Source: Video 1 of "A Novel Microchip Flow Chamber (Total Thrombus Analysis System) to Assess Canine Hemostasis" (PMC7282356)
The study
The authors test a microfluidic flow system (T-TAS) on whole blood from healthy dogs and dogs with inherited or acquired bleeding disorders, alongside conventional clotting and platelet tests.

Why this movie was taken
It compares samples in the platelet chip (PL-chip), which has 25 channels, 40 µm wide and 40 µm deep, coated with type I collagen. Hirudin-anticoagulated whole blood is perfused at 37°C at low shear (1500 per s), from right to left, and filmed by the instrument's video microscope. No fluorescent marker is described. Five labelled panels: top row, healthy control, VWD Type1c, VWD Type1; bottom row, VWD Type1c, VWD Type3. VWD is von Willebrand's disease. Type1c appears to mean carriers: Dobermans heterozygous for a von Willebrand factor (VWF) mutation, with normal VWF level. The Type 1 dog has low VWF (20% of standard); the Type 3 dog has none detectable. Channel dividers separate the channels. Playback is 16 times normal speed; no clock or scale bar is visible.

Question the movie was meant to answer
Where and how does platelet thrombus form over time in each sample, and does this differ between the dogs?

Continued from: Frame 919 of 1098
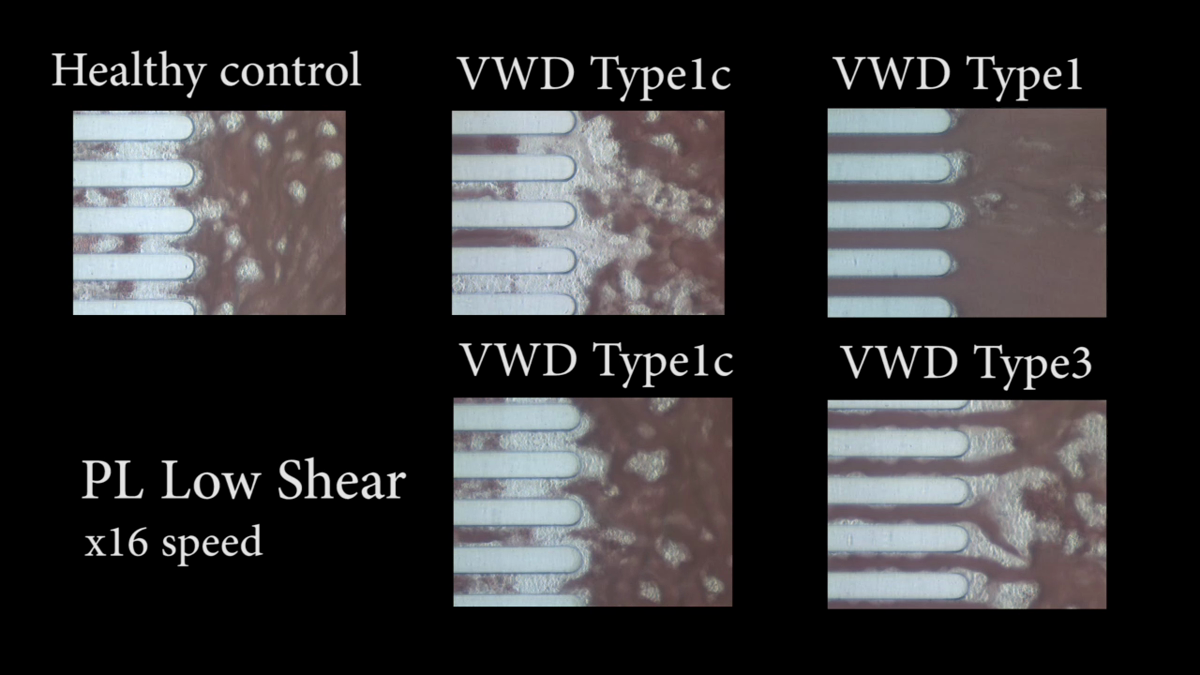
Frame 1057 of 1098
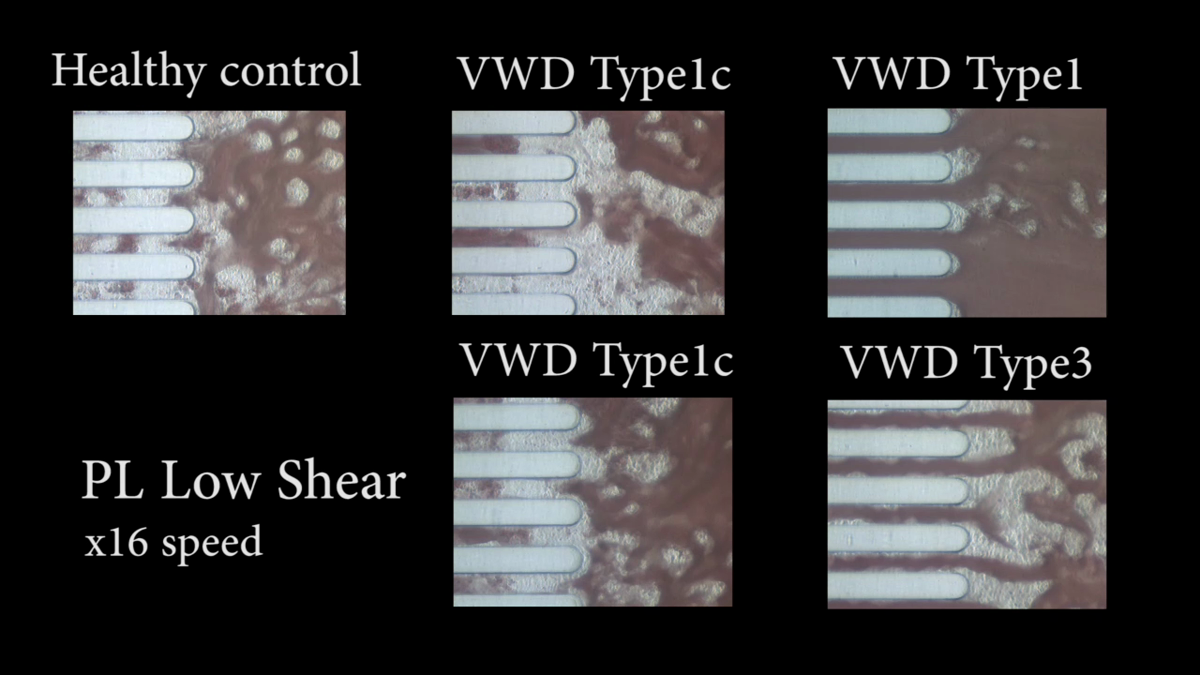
Control platelets now extend their thrombus outside the channels, following the upper carrier's course. Aggregates link into a chain upstream of one divider end. Late in the interval, streaks fan toward the lowest mouths and a large granular mass assembles there quickly, while another deposit thickens at the uppermost divider. Flow diverted from plugged channels probably delivered the platelets and aggregates; no plug is clearly seen to fail, although one beyond the view could have.

The upper carrier's upstream clusters join into thick, dense strands with clearer red-cell-filled gaps between them, suggesting compaction, perhaps by actomyosin contraction or flow pressing platelets together. The lower carrier keeps its plugs and enlarges its outside clumps.

Type 1 clumps grow steadily near two divider ends, but its visible channels stay open, so platelet recruitment is slow rather than absent.

Type 3's fan joins the long cap on the next divider and the bridge between them thickens, closing one winding lane from outside. Red cells remain in the pocket behind, and leakage above or below the bridge cannot be excluded. The other visible lanes stay open. Type 3 platelets can therefore close a mouth, but only by external growth that came late here.

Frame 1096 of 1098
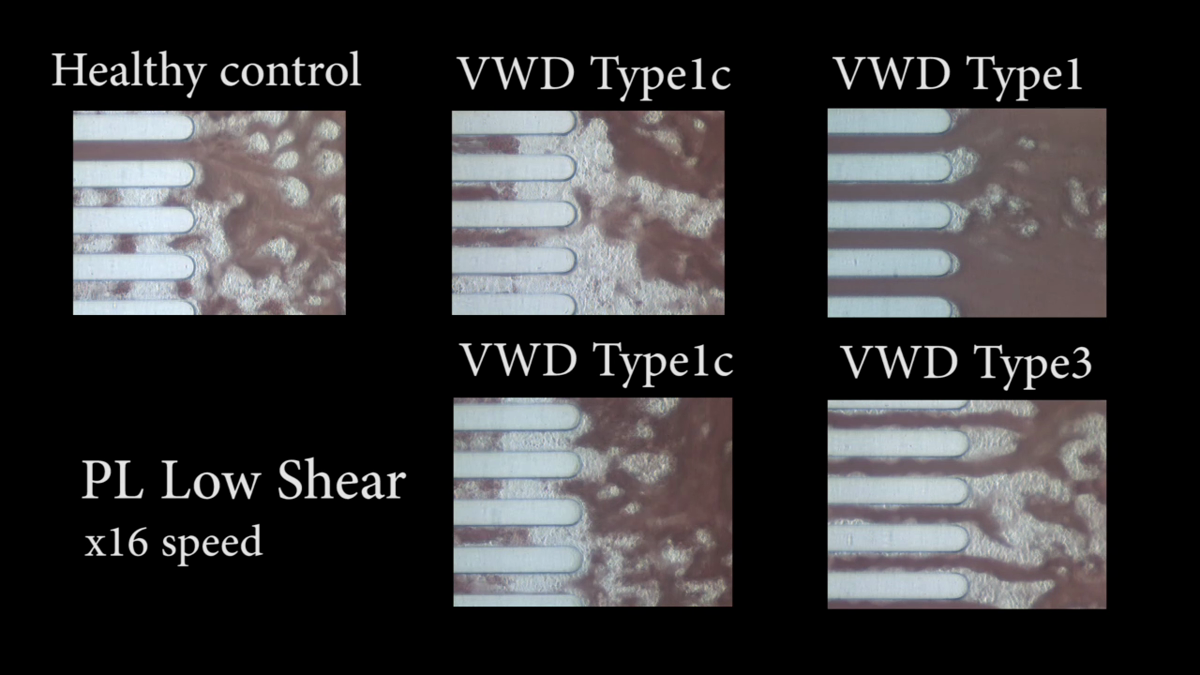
Healthy-control platelets also lose a plug: the mass filling the uppermost full channel holds for most of the interval, then disappears abruptly near the end, together with much of the deposit at the divider beside it. Red cells fill the lane and streaks converge on its mouth, so flow has probably broken through. Just before this, the outside mass at the lowest mouths had enlarged and linked with its neighbours, which may have shifted load onto this plug. Nearby upstream clumps stay attached, so adhesion failed locally. Plug failure is therefore not peculiar to carriers, which supports a shared weakness such as scarce fibrin under hirudin.

The lower carrier adds and links clumps outside its mouths, while the upper carrier changes little. Type 1 channels in view remain open beside sparse clumps. Type 3 keeps its one external bridge, while the other lanes stay open despite large aggregates. The movie thus ends with in-channel plugging in the control and carriers only, though one dog per panel cannot assign this to VWF alone.

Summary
Platelets adhere to the collagen coating, activate and recruit others through released ADP and thromboxane. VWF normally supports capture under flow, and on this chip aggregates form without fibrin (PMC11885686). These mechanisms come from other work. With no clock, I give times as frame numbers.

All samples began clear. By frame 139, Type 3 platelets capped divider ends and the upper carrier's rimmed divider ends and mouths. Between 139 and 277, upper-carrier and control platelets bridged the mouths. The lower carrier began by 415 and had plugs by 553. Plugs then tore away and flow streaks converged on the gaps: in the upper carrier at about 381, 436 and 478, all in one lane; in the lower carrier partly at about 625, then completely at 638 and 776; and in the control at about 1091. The carriers' gaps were resealed; the control's was still open at the end.

Control and carrier samples also built outside the channels. Type 3 aggregates grew large, bridging some mouths from outside and leaving others as open lanes. Type 1 platelets formed only sparse caps, visible by 637, and clumps, evident by 919.

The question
The movie answers the descriptive question fairly clearly, but the role of VWF only partly. Control and carrier platelets built mainly inside the mouths, then upstream (frames 415, 637, 919). Type 3 platelets began on divider ends and spread sideways and upstream, with thin wall deposits. They closed two mouths in the first view (415) and another late (1057), always from outside. Type 1 platelets formed little, beside mostly open channels (637, 919, 1096). Carriers resembled the control except in onset.

In-channel plugging therefore separated samples with normal and low VWF, but onset and total aggregate did not follow VWF level. The companion movie at 2000 per s looks similar: early upper-carrier plugs, Type 3 caps with open lanes, very little Type 1 deposit and a late lower carrier. One dog per panel, unknown platelet counts and haematocrits, uncertain recording starts, and camera moves in the Type 1 and Type 3 panels limit attribution.

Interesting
First, Type 3 platelets aggregated early outside the channels without detectable VWF (frames 139 to 415). Low shear there may allow direct collagen adhesion through α2β1 and GPVI, with fibrinogen bridging. The location is certain, the mechanism moderately likely. Blocking each receptor, adding VWF back and mapping local shear would test it.

Second, plugs failed in the control and both carriers, repeatedly in one carrier lane, and flow apparently shifted to the reopened lanes. Scarce fibrin may weaken anchorage while plugged neighbours raise the load. Failure is clear; the cause is a guess. Allowing thrombin and fibrin to form, and recording pressure with tracer beads, would test it.

Third, Type 1 platelets built less than Type 3 platelets despite having more VWF. In people, the PL-chip is reported to detect Type 3 but not mild Type 1 disease (PMC11885686), so the order here is unexpected. Platelet count, reactivity, haematocrit or early obstruction out of view could explain it; the speckled, apparently slowed channel fits the last. The difference is clear in the visible fields and appears again at 2000 per s, but may be particular to these dogs. Repeating with more dogs, matched counts and whole-chip imaging would test it.

